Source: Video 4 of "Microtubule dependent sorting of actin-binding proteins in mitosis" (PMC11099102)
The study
The authors use a Septase-null (SepA-null) mutant of Dictyostelium discoideum, which lacks a serine-threonine kinase. Its cells become large and multinucleate and stay spread on glass during mitosis. The authors film where actin-associated proteins lie relative to the microtubule system in these cells.

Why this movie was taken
It follows one label of the Arp2/3 complex, an actin nucleator, in a large multinucleate mitotic cell, with other cells nearby. Cells express GFP-Arp3 (green, Arp2/3 complex) and RFP-α-tubulin (red, microtubules). They lie on a cover glass under a thin agarose sheet. Four panels, left to right: merge, Arp3, alpha-tubulin, bright-field. Confocal imaging; fluorescence is by default shown as average projections of z-planes, and the red channel was generally corrected for bleaching. The printed clock runs from 0 to 3704.35 s, with frames about 18 s apart judging from the clock and the number of distinct frames. Scale bar 10 µm.

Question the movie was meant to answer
Where is the Arp2/3 label in the cell, how does it relate to the microtubule structures, and does either change over time?

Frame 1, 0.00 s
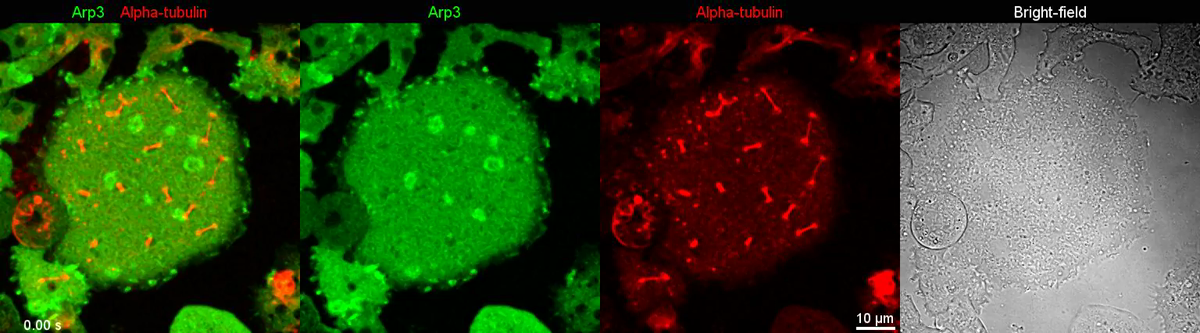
This SepA-null Dictyostelium cell is a single flattened sheet of cytoplasm holding many nuclei, and it has entered mitosis almost in concert. RFP-α-tubulin marks well over a dozen separate spindles, with little sign of the long radial microtubules of interphase. In Dictyostelium, that array breaks down as each centrosome pair builds a spindle inside a largely persistent nuclear envelope. Several spindles near the margin are long dumbbells with bright poles, probably in anaphase, whereas many inner ones are short bars, either at an earlier stage or tilted; the nuclei therefore seem only roughly synchronous.

GFP-Arp3 reports the Arp2/3 complex, which nucleates branched actin filaments. Much of it is diffuse or in a fine cortical texture, but it also concentrates in patches along the cell border, probably small protrusive sites, and in interior spots and rings a few micrometres across. The rings could be endocytic cups or actin structures on the substrate-attached membrane; the projection cannot separate these. They lie among the spindles without consistently coinciding with them.

In other dividing cells, microtubule asters help set polar, Arp2/3-rich cortex apart from myosin-rich furrows. The movie tests whether Arp2/3 becomes arranged around the microtubule system when one cell contains many spindles and, later, asters.

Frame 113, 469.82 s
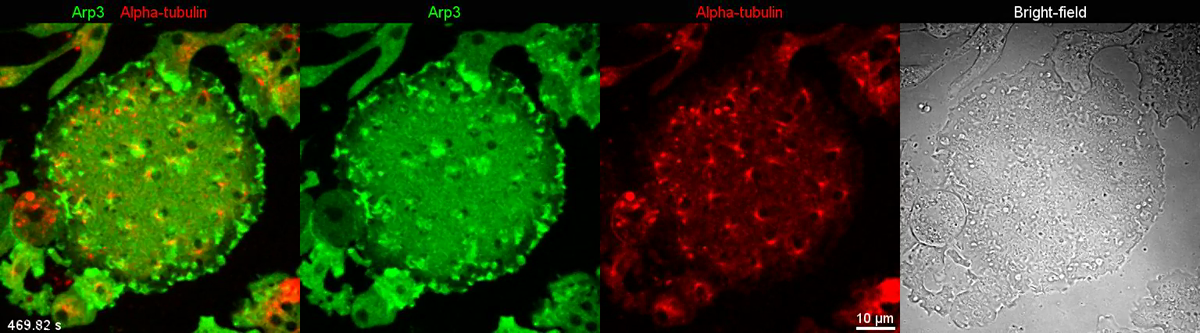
The nuclei have left mitosis while the large cell remains one undivided sheet. By about 235 s most spindle bars had gone, and the microtubules now radiate as small asters, as expected when spindle poles become interphase centrosomes again. Dark round nuclei, many beside asters, now exclude both labels; their envelopes have probably regained the barrier that is partly lost in Dictyostelium mitosis.

Arp2/3 became tied to the microtubule system while spindles were still present. From about 36 to 110 s, patches appeared at the poles of elongating spindles, so the association began in late anaphase. It then grew: by about 145–270 s, Arp2/3 at the tubulin foci averaged about 10–13% above its level at matched positions away from them. This suggests that poles and their asters favour actin branching nearby. In related SepA-null cells, short-lived actin patches near asters lie on the substrate-attached surface [PMC9016623]; this projection cannot place them. That excess has now roughly halved.

Meanwhile the border patches have multiplied into a nearly continuous fringe of small curved ruffles, with further clusters just inside it, so branched-actin protrusion has increased as mitosis ended. No furrow yet crosses the sheet. The small neighbour below, which held a spindle, has opened a deep gap, possibly its cleavage.

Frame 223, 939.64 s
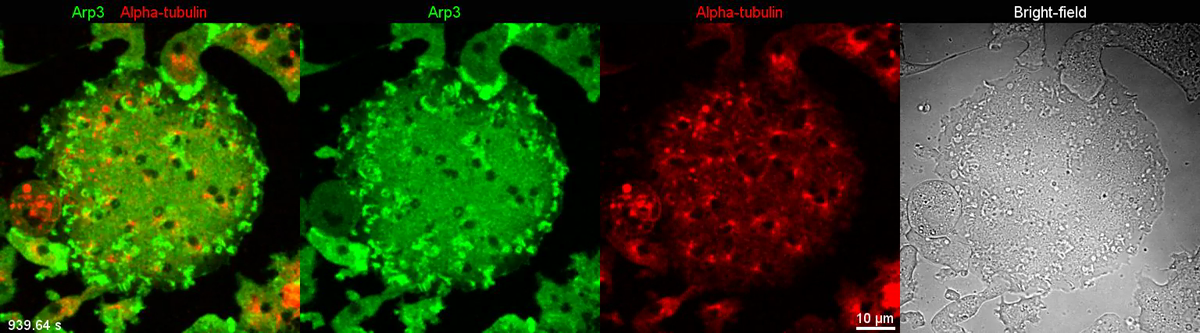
The large cell settles further into its post-mitotic state without dividing: asters persist, most beside a dark, label-excluding nucleus, and no furrow has formed about 12 minutes after the spindles largely disappeared. The nuclei now stand out more clearly, probably through recovering envelopes and swelling.

Arp2/3 has shifted outward. Aster-associated patches were still bright near 540 s and a weak excess at the tubulin foci lasted until roughly 650–750 s, but by about 800 s Arp2/3 was no higher there than elsewhere. The central cytoplasm is now mostly diffuse although its asters remain. An aster alone is therefore not enough to hold Arp2/3; its influence may be limited to the period from late anaphase to mitotic exit. Meanwhile, curved ruffles and clusters have spread into a broad, uneven belt inside the border, deepest on the left and lower sides. Some may be endocytic cups.

Neighbours polarize differently. One upper cell concentrates Arp2/3 in a crescent where it presses against the large cell, with its tubulin focus behind; another advanced with an Arp2/3-rich front, then withdrew, showing ordinary motility.

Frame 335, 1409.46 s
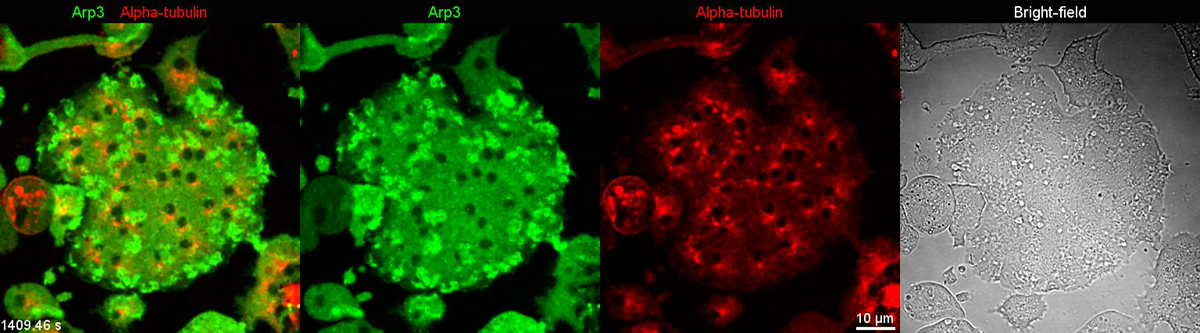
The large cell stays in its undivided, post-mitotic state, about 20 minutes after most spindles disappeared: asters persist beside the well-defined, label-excluding nuclei. Arp2/3 keeps remodelling around them. Through about 1175 s it lies mainly in border ruffles; from about 1250 s these thicken into compact clusters and small rings, and more patches appear farther inside, some near asters but overall no more often than chance. Interior patches are therefore not confined to mitotic exit, but these later ones, perhaps ruffles or endocytic cups, have lost the earlier link to asters.

By about 1230 s the upper border opens a narrow slit beside the upper neighbour, and by now this is a wedge-shaped notch, poor in Arp2/3 along its inner edge. The neighbour's crescent had faded on that flank, but a bright Arp2/3 edge remains where the two cells press together at the notch's inner corner. A one-sided cleavage furrow could begin like this, since furrows typically lack Arp2/3, but pressure from that neighbour could also indent the border.

At the left, a small cell crawls behind its Arp2/3-rich front, wedging itself between the rounded, Arp3-poor cell and the large one, whose border is indented there. Contact alone can therefore shape this margin.

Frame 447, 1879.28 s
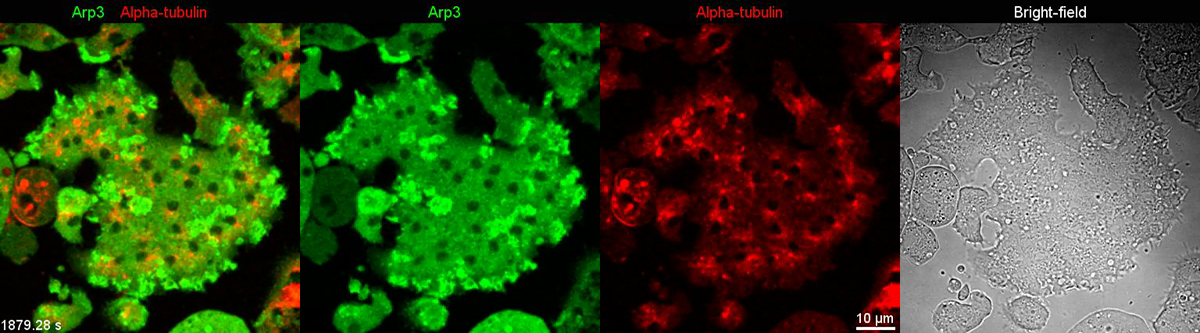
The large cell is now being carved from its margin, although it remains one connected sheet. The upper notch deepens and widens. A second recess opens on the left, from a small gap near 1480 s to a round bay by about 1800 s. Both inner edges are smooth and poor in Arp2/3, whereas ruffles fringe the protruding margin on either side. This fits one-sided cleavage furrows, in which contractile cortex, probably myosin II-rich, suppresses branched actin; myosin is not shown.

Much of each recess is empty, so neighbour pressure alone, which I favoured for the left margin, now explains less. Local retraction remains possible, as neither recess has cut the sheet through.

The lobe between the recesses carries many nuclei and asters. It pushes out an Arp2/3-rich protrusion around 1640–1715 s, then pulls back. Interior Arp2/3 clusters come and go, some beside asters, but much of the middle stays diffuse despite persistent asters, so aster proximity still does not predict where Arp2/3 gathers.

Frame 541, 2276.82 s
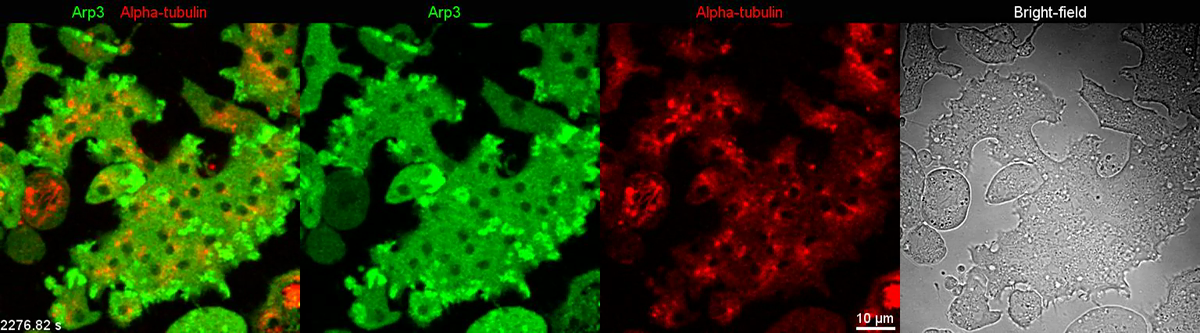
The large cell appears to be continuing cleavage: the upper and left recesses are advancing toward each other, leaving a bridge only about 5 µm wide at its narrowest between the upper-left lobe and the main body. The left bay extends inward and upward, while the upper notch becomes a broad, rounded cleft under the upper neighbour. Their edges away from contacts remain mostly smooth and poor in Arp2/3, unlike the ruffled ends of the lobe and body. This strengthens the furrow interpretation.

The small crawling cell now takes a direct part in the geometry. From about 2100 s it moves along the bay's inner edge, and its Arp2/3-rich front is now lodged at the inner end, pressing toward the bridge. In Dictyostelium, cells that cross a furrow can help daughters separate [PMC6562445]; here the bridge is still intact.

The main body stretches obliquely, with Arp2/3-rich ruffles at its ends, and its upper-right arm advances. Such outward traction probably helps pull the two parts apart, alongside any myosin II contraction in the furrows.

The interior Arp2/3 clusters have shrunk, while asters persist in both parts beside nuclei. Arp2/3 again follows protruding margins more closely than individual asters.

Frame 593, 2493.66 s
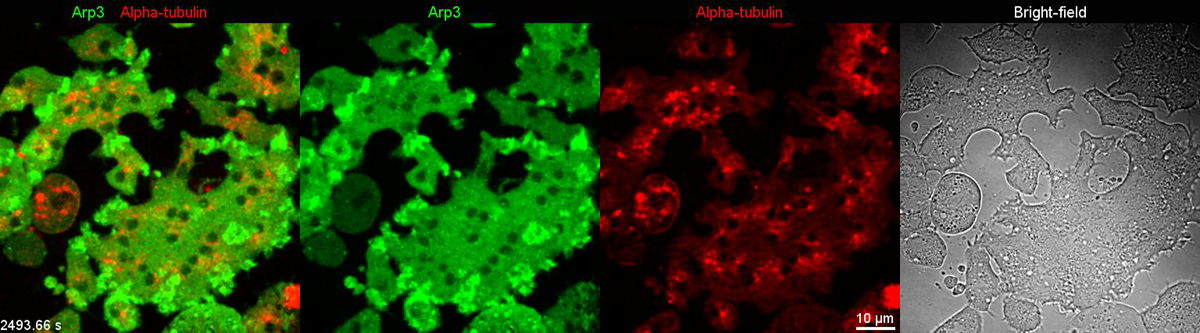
The large cell has probably completed this cleavage: the bridge is a strip only about 3 µm wide at about 2331 s, squeezed between the small crawling cell and the upper cleft, and by about 2400–2420 s a dark gap separates the multinucleate upper-left lobe from the main body. The slow ingression thus ended in a fast separation, perhaps with traction from the ruffling outer ends adding to cortical contraction.

The small crawling cell probably helped. Its Arp2/3-rich front spreads along the thinning bridge from about 2330 s, reaches the upper cleft by about 2400 s, and the gap opens along the side of this cell that faces the main body. Comparable wedging by an interphase cell is described in other multinucleate SepA-null cells [PMC9016623], although this movie cannot show whether the bridge would have failed without it. The bright Arp2/3 where this cell meets the lobe belongs to its own front; I would not read it as furrow Arp2/3. The rest of the cleft edge stays smooth and Arp2/3-poor.

Both parts keep nuclei and asters. Arp2/3 clusters recur inside the main body without marking most asters. The rounded, Arp3-poor neighbour keeps its bright tubulin spots and curved peripheral microtubules, without a spindle.

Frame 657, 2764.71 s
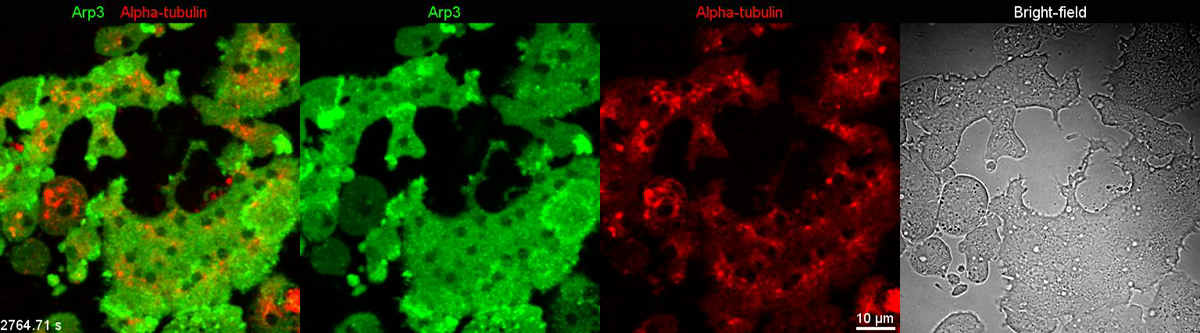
The main body now starts an interphase-like actin programme: Arp2/3 joins expanding waves. From about 2640 s a small ring near the right margin widens, its bright leading rim sweeping inward at about 4 µm/min until the patch is about 13 µm long near 2747 s. A second patch spreads from the lower margin over the same minutes. Nuclei lie within the swept areas, so the fronts cross the sheet without stopping at individual nuclei or asters. Dictyostelium actin waves carry Arp2/3 on the substrate-attached surface [PMC2851664] and disappear early in mitosis [PMC9016623]; these are probably such waves returning. A large interior cluster fragments and fades by about 2710 s as they spread.

The division looks complete: the two parts draw apart without rejoining, and the gap widens as the main body's smooth, Arp2/3-poor cleft edge recedes. The small crawling cell frees its tail from the main body by about 2620 s, then follows its Arp2/3-rich front to the lobe; contact and fusion cannot be distinguished here.

A second separation occurs where an arm of the main body arched around a round, label-poor object, perhaps a non-expressing cell. The ruffling arch breaks around 2550–2585 s, and its left limb thins into a strand. Local tearing or retraction explains this as well as cleavage.

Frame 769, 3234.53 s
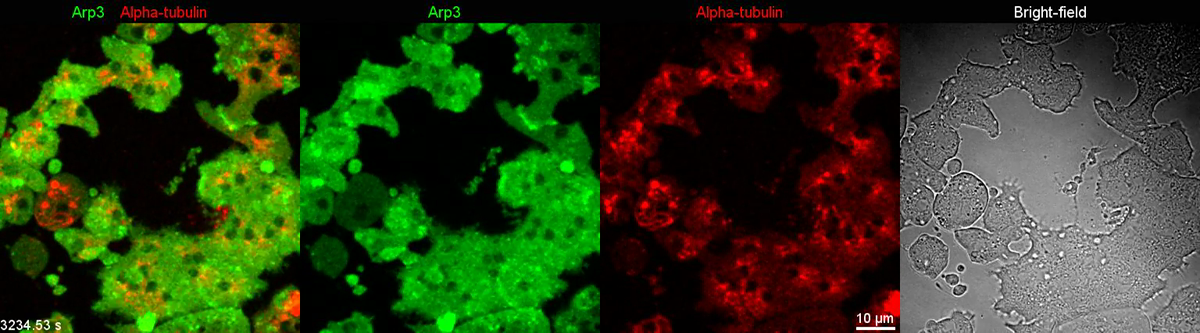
The division holds: the upper-left lobe and the main body stay apart as separate multinucleate cells, each keeping asters beside its nuclei. In the main body, Arp2/3 waves now dominate. The right-hand wave keeps expanding until about 2890 s, slowing as its inner front nears the cleft edge, while its outer side carries the lower-right margin outward by roughly 6 µm. The lower wave travels inward at about 3 µm/min before breaking up near 2900–3000 s. New rings follow, including one from about 3000 s that spreads toward the cleft. The fronts pass over areas holding many nuclei, so they are not organized around single asters.

From about 3090 s the right side pushes a broad, Arp2/3-rich front into the gap, over the area of the label-poor object. The preceding ring reached this margin first, so a wave probably drove its switch from withdrawal to protrusion. Elsewhere the cleft edge bears fine spikes, either retraction fibres or filopodia.

The small crawling cell shows competition between fronts. Until about 3000 s it stretches between Arp2/3-rich ends, one against the lobe and one reaching downward; then the lower end loses its Arp2/3 and is drawn up as a tapering tail. Its distinct outline through most of this favours contact over fusion.

The broken arch leaves beaded, static remnants, supporting tearing rather than orderly cleavage. The lobe's waist narrows but stays connected.

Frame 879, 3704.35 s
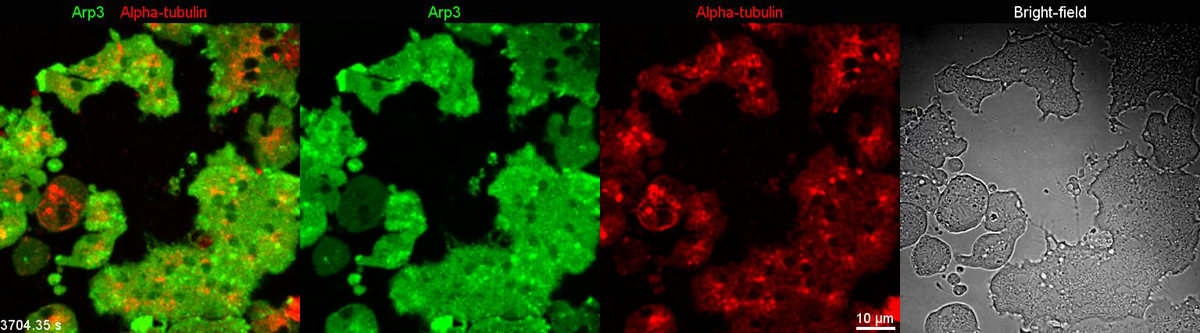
The upper-left lobe now separates as well, with the small crawling cell passing through its waist. This cell's intense Arp2/3 crescent crosses the waist from its inner side and reaches the outer margin by about 3520–3540 s, leaving the lower piece joined only by a thin strand, which parts by about 3690–3700 s. From about 3615 s a narrow label-free slit opens between the crawling cell and the upper piece. The crescent lies on the crawling cell's side of that slit, which also holds its nucleus and tubulin focus, so it is this cell's front and the cells have not fused. Both lobe pieces contain tubulin foci. Wedging by a neighbour, as it probably did at the earlier bridge, with traction explains this split better than a furrow alone.

The main body stays whole, with ruffles and spikes on its margin and small Arp2/3 rings still forming and spreading inside, so wave activity continues. Beside it, the cell with one large aster draws in its long, Arp2/3-poor tail. The rounded neighbour has curved peripheral microtubules and still no spindle.

Asters persist without new spindles and without Arp2/3 above the surrounding level. Over the whole movie, Arp2/3 gathered at spindle poles and young asters for several minutes, then followed protruding margins and finally expanding waves, avoiding the smooth cleft edges.

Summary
Mitosis and cytoplasmic division are uncoupled in this SepA-null cell: many nuclei divide in one cytoplasm, and the sheet is partitioned only later. At 0 s it held well over a dozen separate spindles, while GFP-Arp3 lay in border patches and interior rings. From about 36 to 110 s, during late anaphase, Arp2/3 patches appeared at spindle poles. By about 235 s most spindles had gone, and the patches sat on young asters beside nuclei. Their association peaked at about 145–270 s and was lost by about 800 s, while asters persisted and Arp2/3 built a ruffling belt inside the border.

Smooth, Arp2/3-poor recesses opened from about 1230 s and approached each other by 2277 s; the bridge between them parted at about 2400–2420 s. These were probably one-sided cleavage furrows (myosin II not shown), aided by ruffling ends and by a small crawling cell that pressed its front into the bridge. From about 2640 s Arp2/3 in the main body entered expanding waves, probably a return to interphase behaviour. The upper-left lobe split by about 3700 s as the crawling cell crossed its waist.

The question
The movie shows three successive arrangements. Arp2/3 first lies in rings and patches not tied to spindles (0 s). It then concentrates at late-anaphase poles and young asters, averaging about 10–13% above matched positions at 145–270 s, and falls to chance by about 800 s. Later it follows ruffling margins and, from about 2640 s, waves that move at about 3–4 µm/min across areas holding many nuclei, with no excess at tubulin foci; the smooth cleft edges stay Arp2/3-poor. Both systems therefore change, and their association is transient. Averaged z-planes cannot place interior patches at the cortex, some tubulin foci may be vesicles rather than centrosomes, and this is one cell, so asters causing Arp2/3 recruitment remains unproven.

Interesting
First, asters outlast their Arp2/3 patches, which suggests a window of cortical responsiveness from late anaphase to mitotic exit, after which actin returns to self-propagating waves. Actin waves on the substrate-attached surface are known to disappear early in mitosis [PMC9016623] and to contain Arp2/3 [PMC2851664]. I am fairly confident of the timing, but not of the cause. Depolymerizing microtubules at anaphase or later, with TIRF imaging of Arp3, would test whether asters are needed.

Second, a small crawling cell's Arp2/3-rich front lay along the bridge before it parted, then passed through the lobe's waist, with a slit later showing that it had stayed a separate cell. Neighbours may thus help complete division mechanically, as "midwife" cells do in Dictyostelium [PMC6562445; PMC9016623]. My confidence is moderate for the contact and its timing, lower for necessity. Isolated cells would show whether separation slows without neighbours.

Third, the recesses became visible only about 16 minutes after most spindles vanished. SepA-null cells have delayed cytokinesis, and their furrows form in spaces between asters whether or not a spindle lies there [PMC9016623], so a persisting spindle may not be needed; late retraction beside pressing neighbours could mimic this. I am fairly sure of the delay, less of the mechanism. Imaging myosin II and cortexillin, and blocking myosin II, would separate these.

